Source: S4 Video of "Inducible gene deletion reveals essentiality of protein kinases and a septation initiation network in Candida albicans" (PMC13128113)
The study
The authors build strains in which the last copy of a protein kinase gene, placed at an ectopic site, can be cut out by the FLP recombinase when cells are passaged in an inducing medium. They then test growth and follow the cells by microscopy.

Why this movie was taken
It is a control for the movie of cells that lose their only copy of orf19.3456, an uncharacterized predicted kinase gene. The cells here (M7 strain, wild-type SC5314 background) were passaged overnight in the same inducing medium (YCB-BSA-YE) to excise the ectopic copy, but keep one of the two native alleles. They were then diluted in water, covered with YPD agar and filmed at 30°C. Single panel, transmitted light (DIC), no fluorescent marker. One image every 5 min; the printed clock (h:min) runs from 00:00 to 12:00. No scale is given.

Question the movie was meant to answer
How do cells that went through the induction but still carry one native copy of the gene grow and divide, and what shape do they have over time?

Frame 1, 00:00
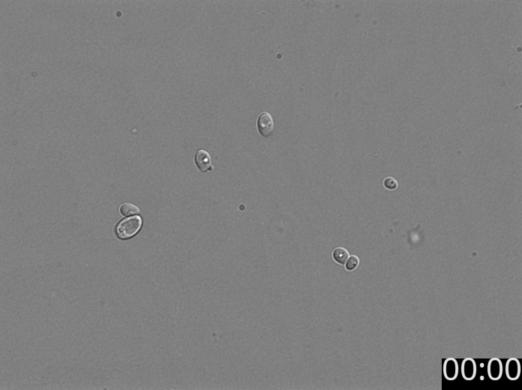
These are *Candida albicans* yeast cells, at the moment they pass from the protein-based induction medium, via water, to rich YPD at 30°C. Each cell is a walled, usually diploid unit that grows by budding: polarized actin and secretion deliver wall and membrane to one site, the nucleus divides between mother and bud, and a septum is built and then cut to release the daughter. In this species the same machinery can keep growing at the tip to form pseudohyphae or hyphae, so cell shape reports on polarity and cell-cycle control. 30°C in YPD without serum normally favours the yeast form.

Passage should have let FLP remove the ectopic orf19.3456 copy, which this image cannot confirm; one native allele remains. The movie therefore tests whether the induction procedure itself slows division or alters shape when the gene is still present.

The population starts sparse and in yeast form: seven round to oval cell bodies, three single and two mother–daughter-like pairs, whose separation cannot be judged here. One single cell carries a tiny knob at its end, possibly a nascent bud or just adhering debris. Bright granules and rounded interiors are probably vacuoles and their inclusions. Sizes vary, as expected for cells caught at different ages and cycle stages, and none is filamentous.

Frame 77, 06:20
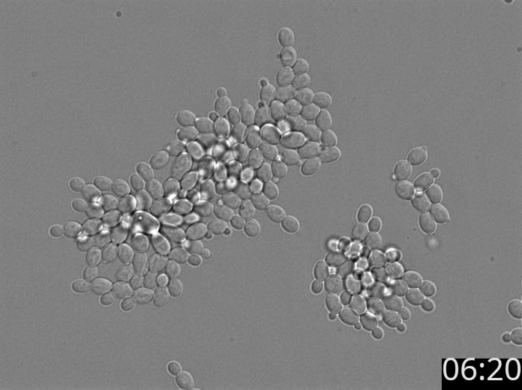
The cells have left their lag and grow exponentially as yeast, so the induction procedure did not block division while one native allele remained. The earlier ambiguous knob was a nascent bud: it enlarged by 01:05 and was about two-thirds of its mother's size by 02:05. By 03:10 both larger single cells had become four-body chains, with mothers budding from opposite ends and daughters budding in turn. The largest founder, mother of one pair, starts buds at about 01:10, 02:30, 03:30 and 04:20, so its cycle settles to roughly 50 to 60 min.

The smallest cell first swelled without a visible bud, its profile growing about 1.6-fold, then budded at about 03:20 and formed a cluster of about ten bodies by 06:20. It budded only when nearly as large as the other unbudded founder had been at its own budding. This fits a small G1 cell that had to reach the size threshold known in this species (PMC5295585). From 03:10, bodies including buds double roughly hourly, so the small cell was delayed rather than defective.

The three neighbouring lineages have merged, and from about 05:20 other colonies grow in from outside the field. Cells remain oval and constricted at their necks, with no hyphae; clustering probably reflects slow separation and confinement under agar. Bright central cells are probably stacked out of focus, so counts there are minimal.

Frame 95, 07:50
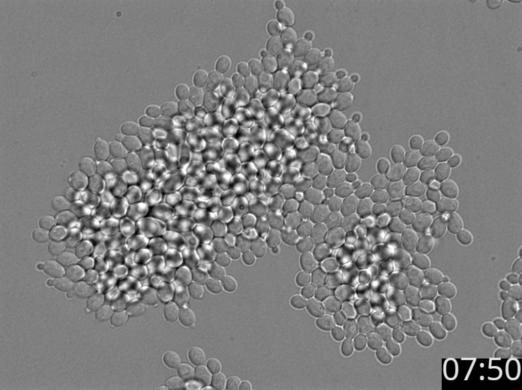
The population is still dividing exponentially, but the crowded lineages now put many of their new cells above or below the first layer. The large colony's bright, overlapping core spreads from a narrow central band to most of its interior, while its outline advances only a few cell widths. Probably, buds growing in the interior push against neighbours and agar until sideways pressure tips or lifts cells out of the layer; the rim, with free space beside it, stays mostly one cell thick.

Budding chains from the large colony reach the neighbouring cluster by about 06:50 to 07:05, and the late-starting lineage joins by about 07:20. That lineage has roughly tripled since 06:20, supporting delay rather than a lasting defect.

Rim cells remain oval, with small buds and constricted necks. One body inside the large colony looks stretched and bulb-ended at 07:15 to 07:20, but an oval cell already lies there by 07:00 and is distinct from the upright cell beyond its tip by 07:30. It is probably two cells aligned end to end as the layers above them change, rather than a lengthening one. No hyphae grow from the edges. Shapes within the stacked core cannot be judged.

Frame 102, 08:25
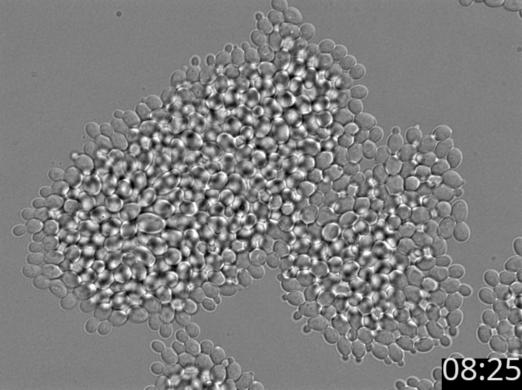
The colony is growing increasingly in thickness while it still spreads. Division continues, and the large colony's overlapping cells extend almost to its edge, leaving a single-layer rim roughly one to three cells wide, while its flanks advance by about one cell width and its free end by nearly two. The neighbouring colony follows: its stacked patch widens, and from about 08:10 small bright bodies appear at the junctions between its flat-lying cells. These are probably buds emerging up or down where packed mothers have no room sideways, so stacking may begin at many scattered sites as well as by interior cells being pushed out of the layer.

Fresh small buds along the rim show that cells there are still cycling, and budding cells link the lower colony to the large one by about 08:25. No filament emerges where the stretched-looking body lay, though overlying cells now hide that spot.

The unusually large oval cell in the core is the largest founder of 00:00, which can be followed without a break to here. It is therefore an old mother that budded repeatedly in the first hours, not a cell newly enlarged or flattened by crowding, and it barely changes size now.

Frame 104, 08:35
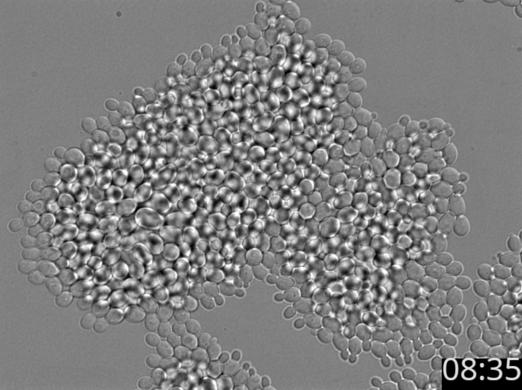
The population keeps dividing as yeast, and the extra volume goes into overlapping layers and, more slowly, into wider colonies. Ten minutes is only about a sixth of the earlier doubling time, so the changes are small. In the neighbouring colony more bright, overlapping bodies lie among the flat cells, leaving a narrower single-layer seam beside the large colony. Along that seam several cells have faceted, nearly polygonal outlines, probably because turgor-filled walls press against each other where cells cannot spread. This supports crowding as the cause of stacking.

Buds still stand out along the outer rim, and the cell bridge to the lower colony is broader. The right-hand colony has closed part of its gap with the neighbour. All colonies shift together from 08:20, probably from stage drift, but relative to the large founder cell in the core the large colony's free margins still advance by about a third to half a cell width, mostly where rim buds enlarge.

The founder cell stays unchanged in size, and visible rim cells remain yeast-shaped, without filaments.

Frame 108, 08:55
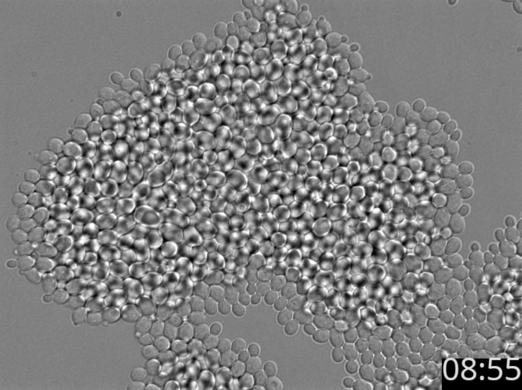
The yeast are still budding, and the neighbouring lineages are now becoming one mat. Along the neighbour's lower and outer edges, small buds enlarge until their cells fill the gaps to the right-hand and lower-right colonies, forming a nearly continuous flat sheet by 08:55. Many small rim buds from 08:35 now approach the size of their neighbours, so bud growth at the edge shows no obvious slowing.

Overlapping cells also cover most of the former single-layer seam beside the large colony. Crowding from both sides probably drives this stacking. Sideways growth has not stopped, though: the large colony's upper flank moves outward by about half to one cell width while the large founder cell in the core hardly shifts, so this is more than drift. Interior division probably pushes that rim outward as well as upward.

Visible edge cells remain oval, or faceted where packed, without filaments; shapes in the stacked core remain uncertain.

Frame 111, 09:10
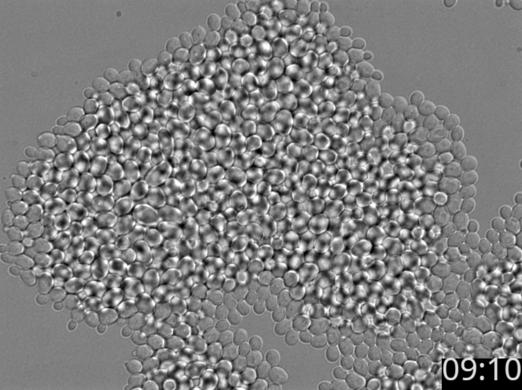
The yeast keep budding, and the added volume again goes both outward and into overlapping layers. The large colony's free end moves outward by roughly half a cell width while the unusually large core cell stays almost in place, consistent with interior growth pushing the rim. Small buds still project from the lower rim, and the right-hand colony's budding edge also advances, so cells with free space are still cycling. Overlapping cells spread into the bridge to the lower colony and cover more of the remaining flat seam, while the open bay between colonies narrows.

An elongated body becomes clear end-to-end with the large core cell by 09:00. It appears nearly full-sized within five minutes, too fast for bud growth, so overlying cells or focus probably shifted to reveal it; whether it is a daughter is unclear. Other stretched cells are visible nearby, so elongated cells do persist in the core, perhaps squeezed or locally polarized. None grows out as a hypha, and visible rim cells remain yeast-shaped.

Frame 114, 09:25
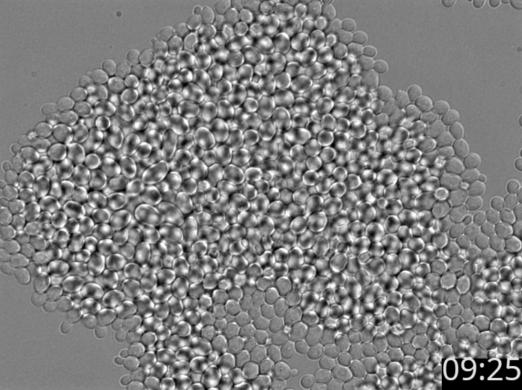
The dividing yeast are now closing the open bay between the large colony and the lower one. Between 09:10 and 09:25 its wide mouth shrinks to a small gap, filled by a flat sheet of oval to faceted cells. Fifteen minutes is only about a quarter of the earlier doubling time, so budding at the bay's edges probably cannot fill it alone. More likely, growth in the crowded interiors also pushes existing rim cells into this last unconfined space, while overlapping cells thicken the bridge beside it. The gap between the neighbour and the right-hand colony also narrows, and small buds still mark free edges.

The unusually large core cell stays in place, but its elongated partner swings from end-to-end to an oblique position. This fits shifting pressure from neighbours, though focus may contribute; it does not settle whether they are mother and daughter. The oblique elongated cell nearby shows no obvious lengthening, arguing against hyphal tip growth there. No filament leaves the visible rim.

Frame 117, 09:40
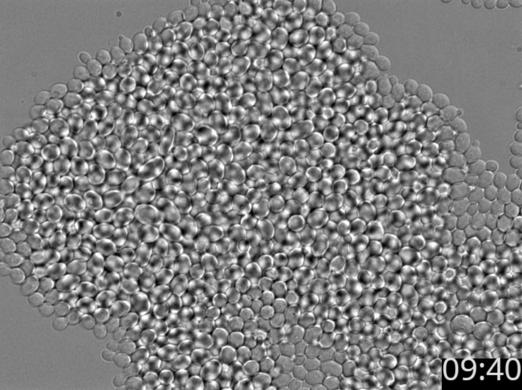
The yeast have sealed the bay between the large and lower colonies, and crowding there now turns a flat sheet into a stack. The last cell-free gap, still open at 09:30, is closed by 09:35. By 09:40 overlapping cells cover much of the former bay, leaving a smaller patch of flat, faceted cells. This order, space filled first and layers added next, supports confinement as the trigger for stacking: once sideways room is gone, new buds and displaced cells probably go up or down.

The seam toward the right-hand colony behaves likewise, its stacked areas now joining, while cells bordering the remaining open notch stay flat. Small buds persist on free rims, and the upper flank creeps outward, so growth continues.

The large core cell and its oblique partner barely move, so the earlier swing has not continued. Nearby elongated cells keep roughly their length over 15 minutes, which again argues against hyphal tip growth. No filament emerges from the visible rim.

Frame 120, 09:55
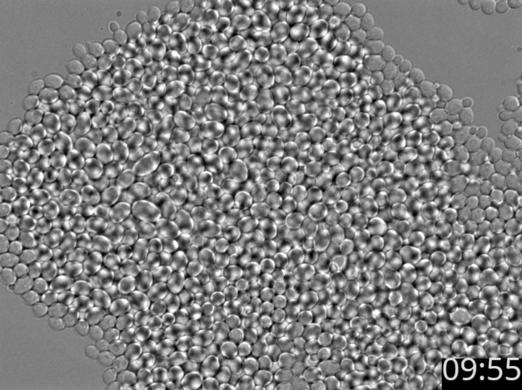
The yeast are now stacking over the sheet that filled the former bay. By 09:55 only a small remnant of flat, faceted cells is left there, again showing space filled first and layers added soon after. The open notch beside the right-hand colony is also closing. Flat cells move up into it from its inner end while the stacked front follows behind, so the single-layer margin shifts outward rather than simply disappearing.

The large colony's upper flanks advance by about half to one cell width, while a separate colony beyond them moves slightly the opposite way. Drift cannot explain both, so this is real expansion. On the flank beside the notch, a barely visible bud grows to roughly half its mother's width, direct evidence that rim cells are still cycling.

The large core cell and its elongated neighbours hold their size and place. Visible rim cells remain yeast-shaped, with no filaments.

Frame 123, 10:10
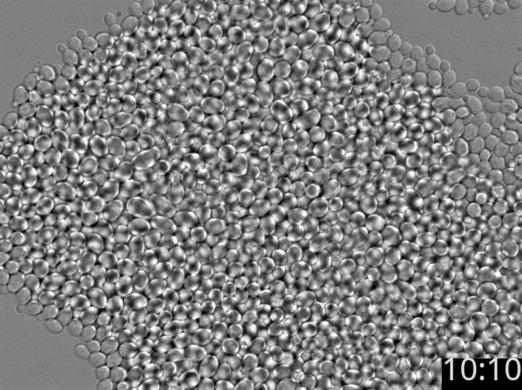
The budding yeast now bridge the open notch, joining the large colony's flank to the right-hand colony by 10:10. Flat oval cells first narrow the notch by 10:05, then close it at its mouth. Behind them, overlapping cells cover much of the patch that was flat and faceted at 09:55, and the remnant over the former bay is also largely covered. Repeating this sequence at another junction strengthens the case that lost sideways room drives stacking, with interior growth probably pushing the flat margin forward.

On the upper flank, a barely perceptible knob on one rim cell becomes a distinct small bud, so cells with free space are still entering new cycles. This flank advances only a fraction of a cell width relative to the large core cell.

The large cell and the oblique elongated cell keep their size. Ovals beside them sharpen within five minutes, too fast for growth, so focus or rearrangement probably exposed them, and the elongated partner is no longer traceable with confidence. No filaments emerge from the visible rim.

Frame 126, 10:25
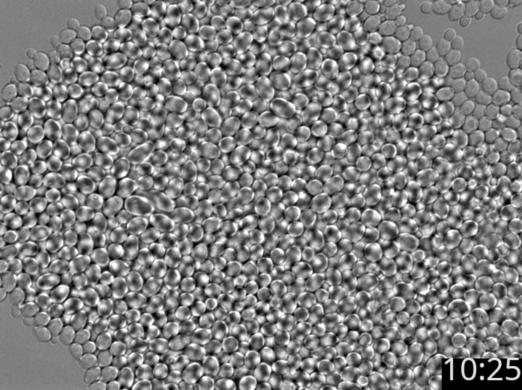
The yeast are still dividing, and the merged colony is now closing on the separate colony beyond its flank. Relative to the large core cell, which barely moves, the rim there advances by more than one cell width while the separate colony comes the other way, so the gap shrinks to roughly one cell width at its narrowest. Drift cannot move two edges toward each other. A small bud on the advancing rim enlarges, but its mother is carried outward too, which supports interior growth pushing the margin as well as local budding. Behind the rim, stacked cells move further into the flat sheet that sealed the notch.

In the core, one oval cell turns progressively from lying across to nearly upright in the image plane by 10:25. Such a stepwise turn fits neighbours shoving it better than a focus change, direct support for internal rearrangement. The oblique elongated cell shows no clear lengthening, and no filaments leave the visible rim.

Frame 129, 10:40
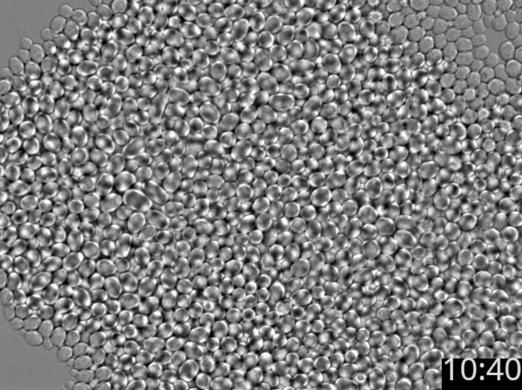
The budding yeast have now joined the merged colony to the separate colony beyond its flank. The two flat margins first touch at about 10:30, and by 10:40 only a small cell-free pocket remains. Fifteen minutes is about a quarter of the earlier doubling time, so local budding probably could not close the gap alone. Inward growth from both sides, with crowded interiors pushing, is more likely. The new junction is a single layer of oval to faceted cells, while the stacked front behind has advanced over part of the older flat sheet, repeating the sequence of filling first and stacking second.

At the opposite, free flanks, rim cells move outward by about half to one cell width relative to the large founder cell, so expansion continues where space remains. In the core, the oblique elongated cell shows no clear lengthening. A narrow, bent body becomes visible between ovals, probably a squeezed or newly focused cell, though local elongation cannot be excluded. Visible rim cells remain yeast-shaped, without filaments.

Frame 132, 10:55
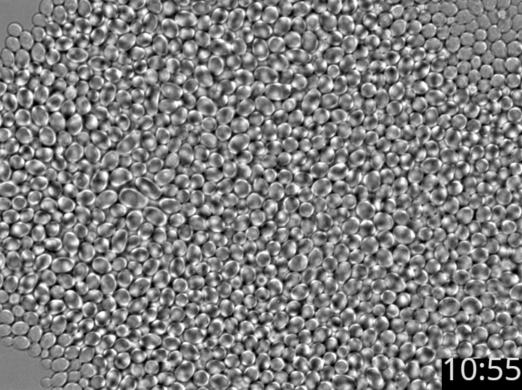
The yeast are still making new volume throughout the colony, and this now shows as a graded outward flow. The large founder cell itself is carried by a third to half a cell width, and ovals between it and the upper flank go further the closer they lie to the rim, ending up about half a cell width or more farther out than it does. Drift would shift them all equally. Across the mat, neighbours separate enough to stretch its area by about 5% in 15 min, so growth spread through the interior probably pushes the margin. Growth kept in the plane at the earlier pace would give about 15%, so much of any new volume must go into layers, unless division has slowed. The lower flank also advances, by roughly one cell width.

At the newest junction, flat cells close the last visible pocket by about 10:50. The stacked front moves two to three cell widths into the sheet, and a few small bright bodies appear over its flat cells, probably buds leaving the plane. This again fits space filling before stacking.

The oblique elongated cell keeps its length. The narrow bent body stays wedged between ovals without extending, so it is squeezed or only partly exposed rather than growing at a tip. No filaments leave the visible rim.

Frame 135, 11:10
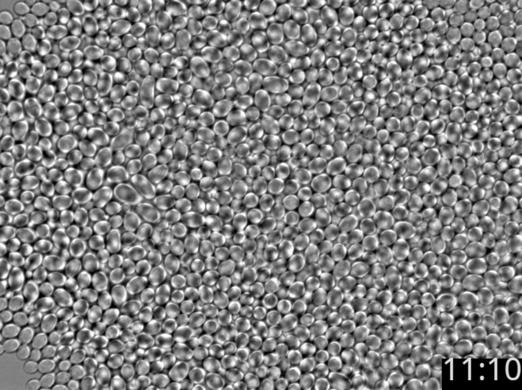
The yeast keep dividing, and growth throughout the crowded interior still pushes free margins outward while adding layers. Relative to the large founder cell, the upper flank moves out by roughly one cell width and the lower by about half, so drift cannot account for it. The open ground beyond the upper flank is filled by about 11:05 to 11:10, leaving only the lower flank with a free edge in view. At the newest junction, the stacked front advances steadily over most of the flat sheet still in view. With sideways room lost there, buds and displaced cells probably keep going up or down.

The narrow bent body in the core broadens into a full-width, round-ended elongated cell by 11:10, with little change in length. Real widening that fast is unlikely, so it was probably one exposed edge of a partly hidden cell. Meanwhile the oblique elongated cell blurs without lengthening, as if covered or moved out of focus. Both argue for rearrangement between layers rather than tip growth. Visible rim cells remain yeast-shaped, without filaments.

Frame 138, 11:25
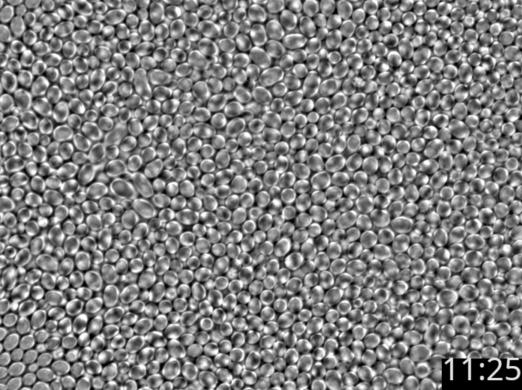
The yeast have now filled all the free space in view, so further growth here must go into extra layers or push cells out of the field. At the lower flank, the last open corner is still visible at 11:10, shrinks to a trace by 11:20 and is covered by flat oval cells by 11:25. This rim advances by at least one cell width relative to the large founder cell, so drift does not explain it. At the newest junction, overlapping cells cover nearly all that remained of the flat sheet, again following lateral closure.

In the core, the recently exposed round-ended elongated cell tilts and curves slightly between its neighbours without clear lengthening, which fits pressure from crowding. The oblique elongated cell and the large cell's elongated neighbour also keep roughly their length, again with no sign of hyphal tip growth. The flat cells still visible are oval and yeast-shaped. Even without an open rim, expansion can still be read from neighbours moving apart: the mat stretches by about 4% in area over these 15 min, similar to the preceding interval.

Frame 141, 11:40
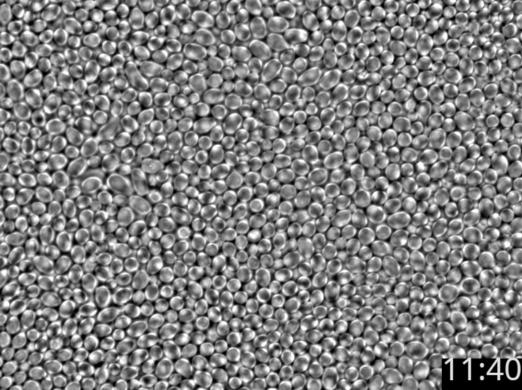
The yeast have lost nearly all their single-layer area in view, and growth continues as stacking and internal rearrangement. The flat, faceted cells that sealed the lower flank by 11:25 shrink to a smaller patch by 11:35, and by 11:40 overlapping cells cover almost all of it. This last sheet therefore repeats the sequence: sideways closure, then extra layers.

Sideways flow has not stopped. Cells toward the former upper flank are carried about a quarter to half a cell width farther outward than the large core cell, so drift alone cannot explain it. Division, probably spread through the mat, must be pushing cells out of the field, though individual buds are now hard to follow.

In the core, the round-ended elongated cell turns steadily from nearly upright to oblique and stays curved without clear lengthening, as expected if neighbours are bending and shoving it. A blurred body appears between ovals near the large cell, probably from another layer. No hyphae are visible, but lower layers cannot be judged.

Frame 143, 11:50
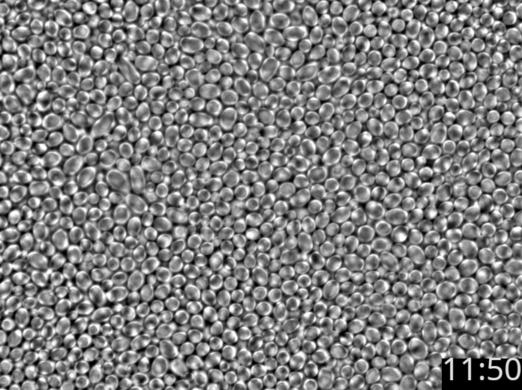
The yeast mat is now full but still stretching in its plane, as cells shove one another and are pushed out of the field. Neighbours move apart enough to expand its area by about 3% in ten minutes, much the same pace as in the preceding hour. The large founder cell, which hardly changes size, is carried outward with its surroundings by about a third of a cell width. Around it, the oval on one side swings from lying across to a steep oblique angle by 11:45 and keeps it, and the elongated cell on the other side turns from oblique to nearly upright. Growth in neighbouring or hidden cells probably supplies the pressure. No individual bud can be followed convincingly here, so the division rate cannot be read, although the steady stretch argues that growth has not stopped.

The curved elongated cell shifts outward by about half a cell width and looks straighter and narrower by 11:50. Bending forces may have eased, or it may have rolled or tilted. The oblique elongated cell sharpens by 11:45 without clear lengthening, supporting movement between focal layers over tip growth. The blurred body noted at 11:40 is gone within five minutes, which also fits another layer. Visible cells remain mostly round to oval, with no hyphae.

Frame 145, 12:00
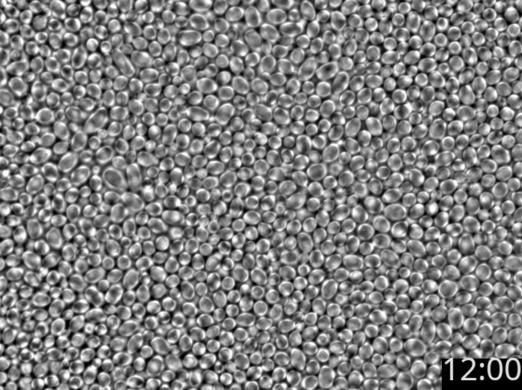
The yeast end the movie as a full, layered mat that is still spreading. Its area stretches by about 3 to 4% in these ten minutes, no slower than an hour earlier, so growth somewhere in the mat has not visibly faded. The upper elongated cell and its neighbours move outward by about half a cell width, while the large founder cell moves somewhat less and cells in the opposite part of the mat shift least. This graded movement cannot be drift alone and probably reflects continued division, though individual buds cannot be followed.

The upper elongated cell, narrow at 11:50, looks broad again by 12:00 with little clear change in length, so tilting or focus explains its narrowing better than eased bending. The oblique elongated cell and the large cell's elongated neighbour also show no clear lengthening. An oval below them blurs, probably through movement between layers.

Over 12 h, cells keeping one native allele went from seven bodies, joined by colonies that grew in from outside the field, to a confluent mat, staying mostly round to oval without visible hyphae. The largest founder is still recognisable in its core. The induction procedure therefore allows sustained yeast growth, although hidden layers and the final division rate remain unresolved.

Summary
*C. albicans* yeast grow by budding: polarized secretion builds a daughter at one site, then a septum separates it from the mother. At 00:00 there are seven yeast-form bodies. An ambiguous knob proved to be a bud, about two-thirds of its mother's size by 02:05, and by 03:10 the two larger single cells had become four-body chains. The largest founder budded at about 01:10, 02:30, 03:30 and 04:20. The smallest cell swelled, first budded at about 03:20, then formed about ten bodies by 06:20. From 03:10 to 06:20, bodies doubled roughly hourly.

By 07:50 the crowded interiors were layered while rims stayed flat. Colonies spread and merged, including some that grew in from outside the field: flat cells closed the bay by 09:35, a notch by 10:10, a third junction between 10:30 and 10:50 and the last free corner by 11:25. Overlapping layers then spread over each sheet. Growth in the crowded interior probably pushed rims outward and surplus cells up or down. By 12:00 the full mat was still stretching by about 5% of its area per 15 min, no slower than at 10:25. Visible cells stayed mostly round to oval, with no hyphae.

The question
The movie answers this largely. After induction, cells with one native copy grow well and bud as yeast. The 00:00 to 06:20 frames show recovery, budding and roughly hourly doubling; 08:55 and 09:55 show oval rim cells with small buds; 11:10 and 12:00 show a confluent mat without visible hyphae. Shape and sustained growth are clear for visible cells, apart from one large founder and a few elongated ones. In the study's movie of wild-type SC5314, early colony area doubles about as fast (roughly 70 min in both from 03:00 to 05:00), so no slowing shows, though one movie each cannot exclude a mild one. In the companion deletion movie, by contrast, cells bud at first but elongate by 05:00 and form filaments by about 08:00, which ties that change to losing the gene rather than to the induction. The late division rate and shapes in hidden layers here stay unclear, and the image cannot confirm that the ectopic copy was excised.

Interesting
1. The smallest founder started late, then caught up. It budded only after growing about 1.6-fold in profile, to nearly the size at which another founder had budded, as expected if a small G1 cell must reach a size threshold. The delay is clear, the cause a guess from one cell. Measuring birth size against time to first bud in many cells, with a G1 cyclin (Cln3) reporter, would test it.

2. Stacking repeatedly followed sideways closure, and from 08:25 in-plane stretching (about 1 to 5% per 15 min) was far below the roughly 15% that the earlier doubling would need. Mechanical confinement may tip cells and redirect buds out of the plane, but growth may also have slowed, since growth-induced pressure inhibits division in other confined cells (PMC11809470). I am fairly confident of the order, less of the mechanism. Three-dimensional imaging with labelled walls under agar of different stiffness could separate these.

3. The unusually large core cell is the largest founder of 00:00, followed without a break for 12 h. It budded about hourly at first, so it was not arrested then; whether it still budded once buried, and why it is so large (age or higher ploidy), is unknown. Several elongated cells also persisted in the core without clear lengthening and may be squeezed or locally polarized. Bud-scar staining, DNA content and comparison with uncrowded cells would help.

